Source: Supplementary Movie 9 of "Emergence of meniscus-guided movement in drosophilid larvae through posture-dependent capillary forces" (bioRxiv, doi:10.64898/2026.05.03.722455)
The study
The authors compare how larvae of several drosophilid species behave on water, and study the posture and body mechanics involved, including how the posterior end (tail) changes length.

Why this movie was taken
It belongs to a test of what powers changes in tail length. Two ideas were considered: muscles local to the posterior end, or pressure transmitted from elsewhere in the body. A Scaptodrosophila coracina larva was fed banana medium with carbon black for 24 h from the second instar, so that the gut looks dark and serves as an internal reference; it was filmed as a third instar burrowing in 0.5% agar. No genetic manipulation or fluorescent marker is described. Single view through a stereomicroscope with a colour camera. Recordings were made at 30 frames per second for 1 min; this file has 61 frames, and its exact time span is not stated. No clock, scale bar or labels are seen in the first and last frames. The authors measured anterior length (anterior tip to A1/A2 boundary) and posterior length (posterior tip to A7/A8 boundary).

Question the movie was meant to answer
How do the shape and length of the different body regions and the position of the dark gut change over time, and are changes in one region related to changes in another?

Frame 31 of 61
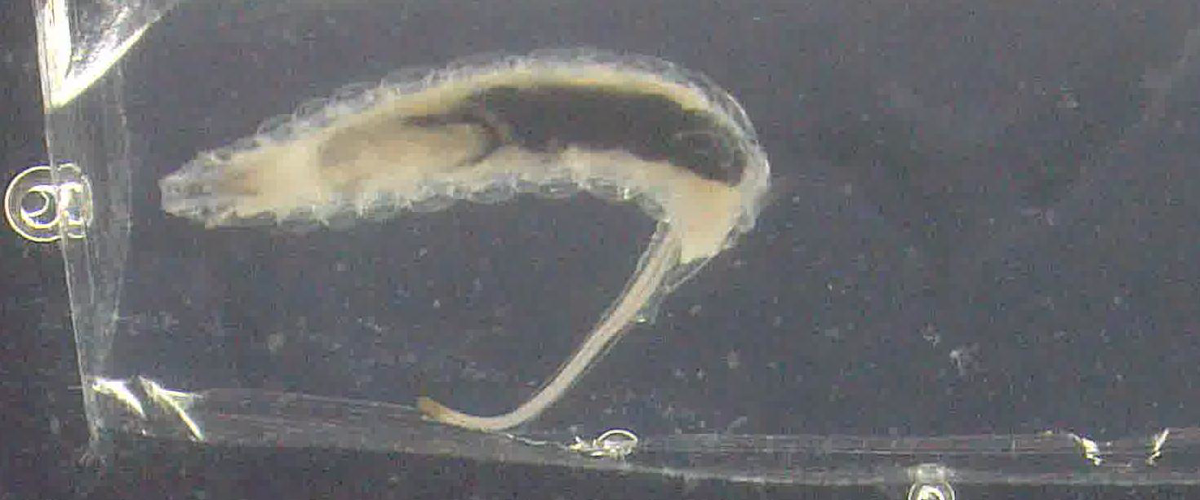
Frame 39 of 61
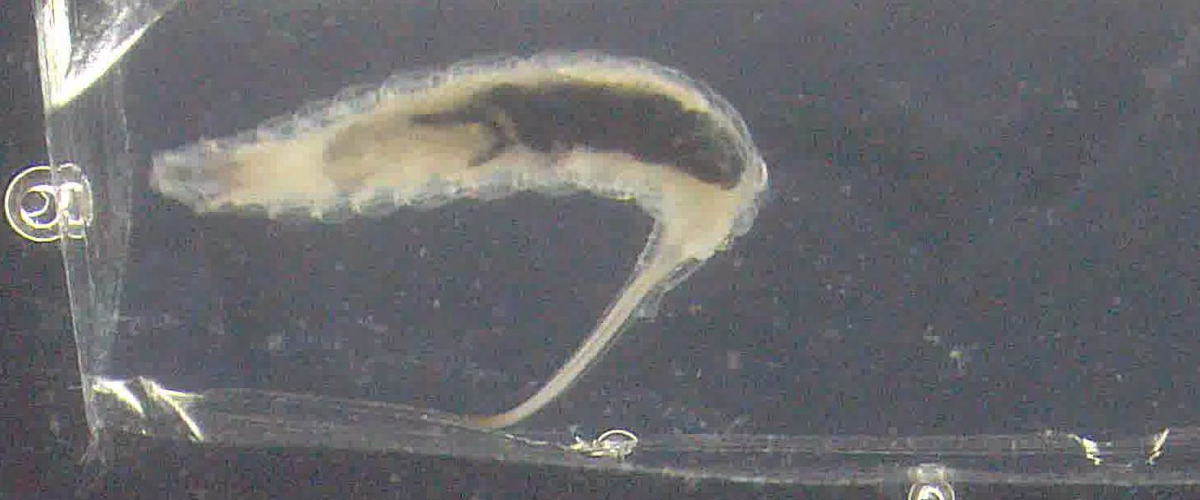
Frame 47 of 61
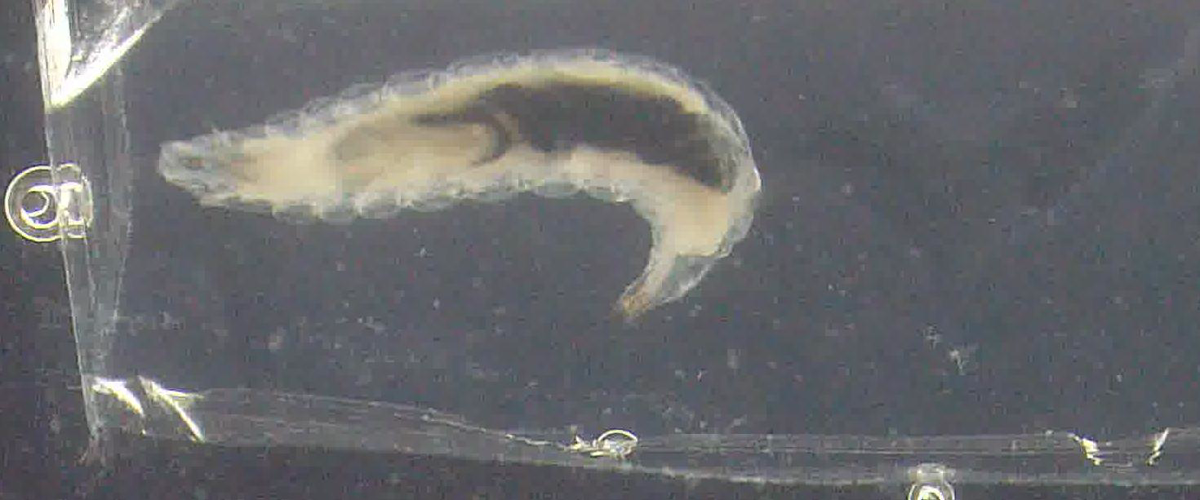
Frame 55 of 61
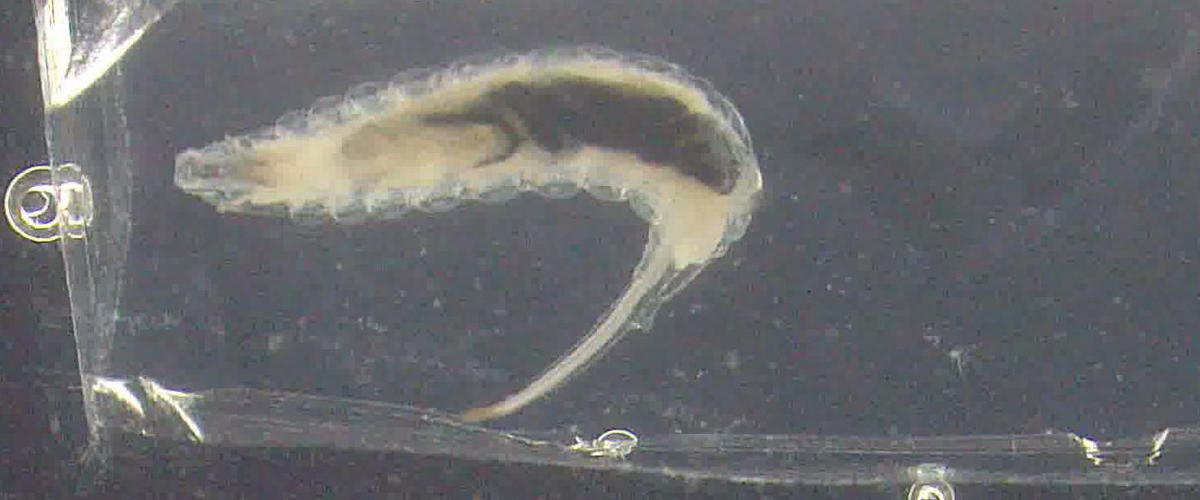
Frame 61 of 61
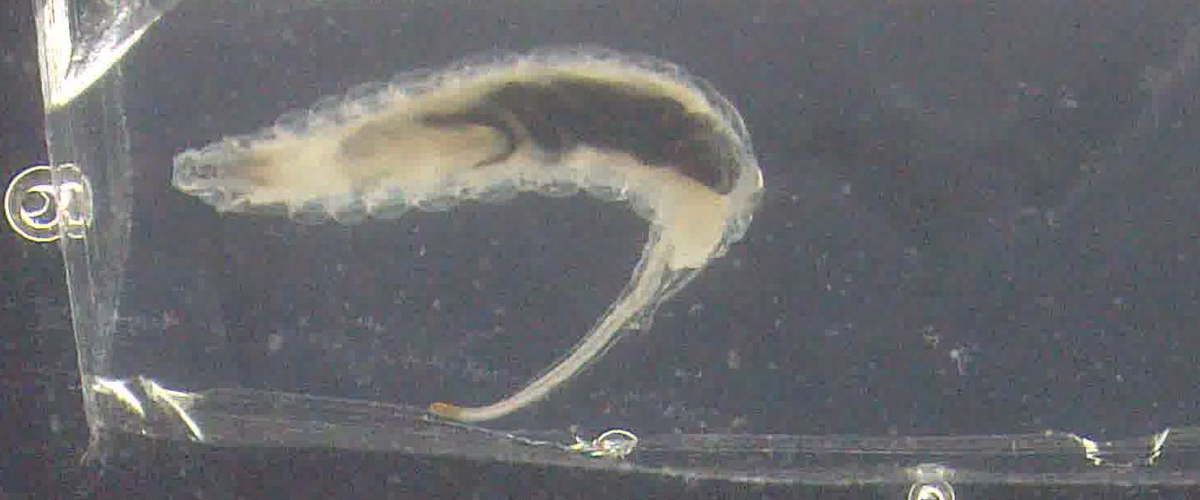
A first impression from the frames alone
Anterior movement leads tail movement at both reversals. The head front edges forward around frames 35-37, before the tail clearly shortens between 37 and 38. It then turns back at about 43-47 while the tail is still shortening, and much of its withdrawal is complete by 49, when the tail is still a stub that has only begun to lengthen. The same order at two opposite reversals is more informative than simple anticorrelation. It is what a trunk-first pressure change with a delayed tail response would give. A motor programme that activates front and rear with a fixed delay would look the same. The head displacements are small.

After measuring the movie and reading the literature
Larva's front and trunk turn before its tail
In one filmed fly larva the front and middle of the body changed direction 0.2-0.4 s before the long tail at three of three turning points, but the paper already plots that order, a second film shows a tail growing before the front shortens, and timing alone cannot show that body pressure drives the tail.

What would settle the cause cannot be done here: no ligature, pressure record or muscle imaging exists for these files, and the movie holds about two cycles of one larva.

What is seen is an order. Figure time labels make the file about 15 frames per second (inference) and the camera is still. The front and middle of the body turn before the tail at three of three tail reversals. At the single tail maximum, front and mid-trunk begin to lengthen at 34-35 and the tail clearly shortens at 37-38. At the two minima the mid-trunk begins to shorten at about 3 and at 43, and the tail reaches its minimum at 8-9 and at 48. The leads are about 0.2-0.4 s. In 27 repeat trackings the mid-trunk onset at both later reversals never moved.

The first reader's wording needs narrowing. Much head movement after 37 is lifting, not lengthening. Measured over the foremost landmarks only, shortening is mostly detected at 46-48 and 9-12, level with the tail minimum rather than ahead of it, though the threshold is strict for so short a distance. It is the trunk, more than the head end, that leads there.

Does trunk pressure then drive the tail? It cannot be told. For it, the tail goes on growing after the trunk has nearly stopped at 51-52, as slow unfolding under held pressure would. Against it, trunk and tail shorten together at 43-48 while the trunk deepens; anterior length is flat while the tail loses over 200 px at 37-43, and creeps up while the tail grows at 54-61. The order also reads as rear-to-front shortening: tail and rear trunk, then middle, then front. Negative and positive correlations at opposite lags describe the same offset.

The other agar film goes against a general rule, 0 of 1: in Movie 8 the tail makes 48% of its growth in about 0.9 s before the mouth retreats or the trunk shortens. Its onset is not filmed, so it is not a strict lag test.

The source paper plots the order in Fig. 6C for 14 animals and the strongest negative correlation at +0.1 to +0.2 s in 6D, but its text speaks only of antiphase coupling, and Methods and legend give positive lag opposite meanings. Supplementary Figs 1-3 add no timing. The nearest other paper opened, PMC9199175, concerns head and tail moving together in crawling.

The finding is real in narrowed form, largely already plotted, and undecided as to mechanism.

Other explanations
1. Trunk-first pressure change, tail follows late (about 28%). For: front-plus-trunk order at 3 of 3 reversals in this larva; the tail grows from 234 to over 360 px at 51-55 with the trunk nearly still, as slow unfolding under held pressure would. Against: Movie 8, 0 of 1; joint shortening at 43-48; foremost region not leading at 2 of 2 tail minima. No pressure measured.

2. Tail retractors shorten the tail and general body pressure re-extends it; front change is posture (about 12%). For: abrupt shortening with the rear trunk drawn in; head lift at 37-43. S. coracina has posterior muscle, including three arrowed transverse muscles similar to those in D. melanogaster (Supplementary Fig. 2), so ordinary retractors are not excluded. Against: mid-trunk turns first at all three reversals.

3. Contact with the agar edge holds the tail tip at 31-37 (about 4%). For: tail bent along the edge. Against: free stub at 43-49 also turns after the trunk. For the single tail maximum this cannot be excluded.

4. Tracking artefact (about 1%). Against: mid-trunk onset identical in 27/27 runs at both later reversals.

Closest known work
Nearest: the source preprint 10.64898/2026.05.03.722455 (opened in passages). Same species, assay and variables; Fig. 6C already shows the order. Left as new: only the stated lead times in one larva, the mid-trunk turning with or before the front, and the sign contradiction.

PMC9199175 (opened in passages): D. melanogaster crawling; 'piston' phase with head and tail moving together. Same: front-rear coupling in a fluid-filled larva. Differs: same direction, no extensible tail, no such delay.

PMC10409504 (opened in passages): synchronous A2-A7 transverse muscle contraction between waves, hydrostatic support for head extension discussed. Differs: no tail-length lag.

PMC5584988: search result only, not opened; digging in hydrogel.

Seven searches, titles and abstracts only, gave no closer report.

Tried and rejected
Automatic leftmost-edge head position failed (stuck at 128 px). Geodesic tail length followed the trunk at frames 19 and 21-23; these were interpolated and are not used for timing. Frame 54 also interpolated; frame 39 noisy. One static speck was lost by the tracker. Movie 8 tail template slipped late, replaced by colour detection. Head-tip x rejected as a length measure because the head lifts about 33 px between 37 and 43. A1/A2 and A7/A8 boundaries were not identified with certainty; v1, v2, d1, d2 and d3 are body-wall landmarks near the front, so lengths are not identical to the authors'. The claim that the head end itself leads at every reversal was dropped after a check. Direction of cause from cross-correlation was rejected (about one cycle).

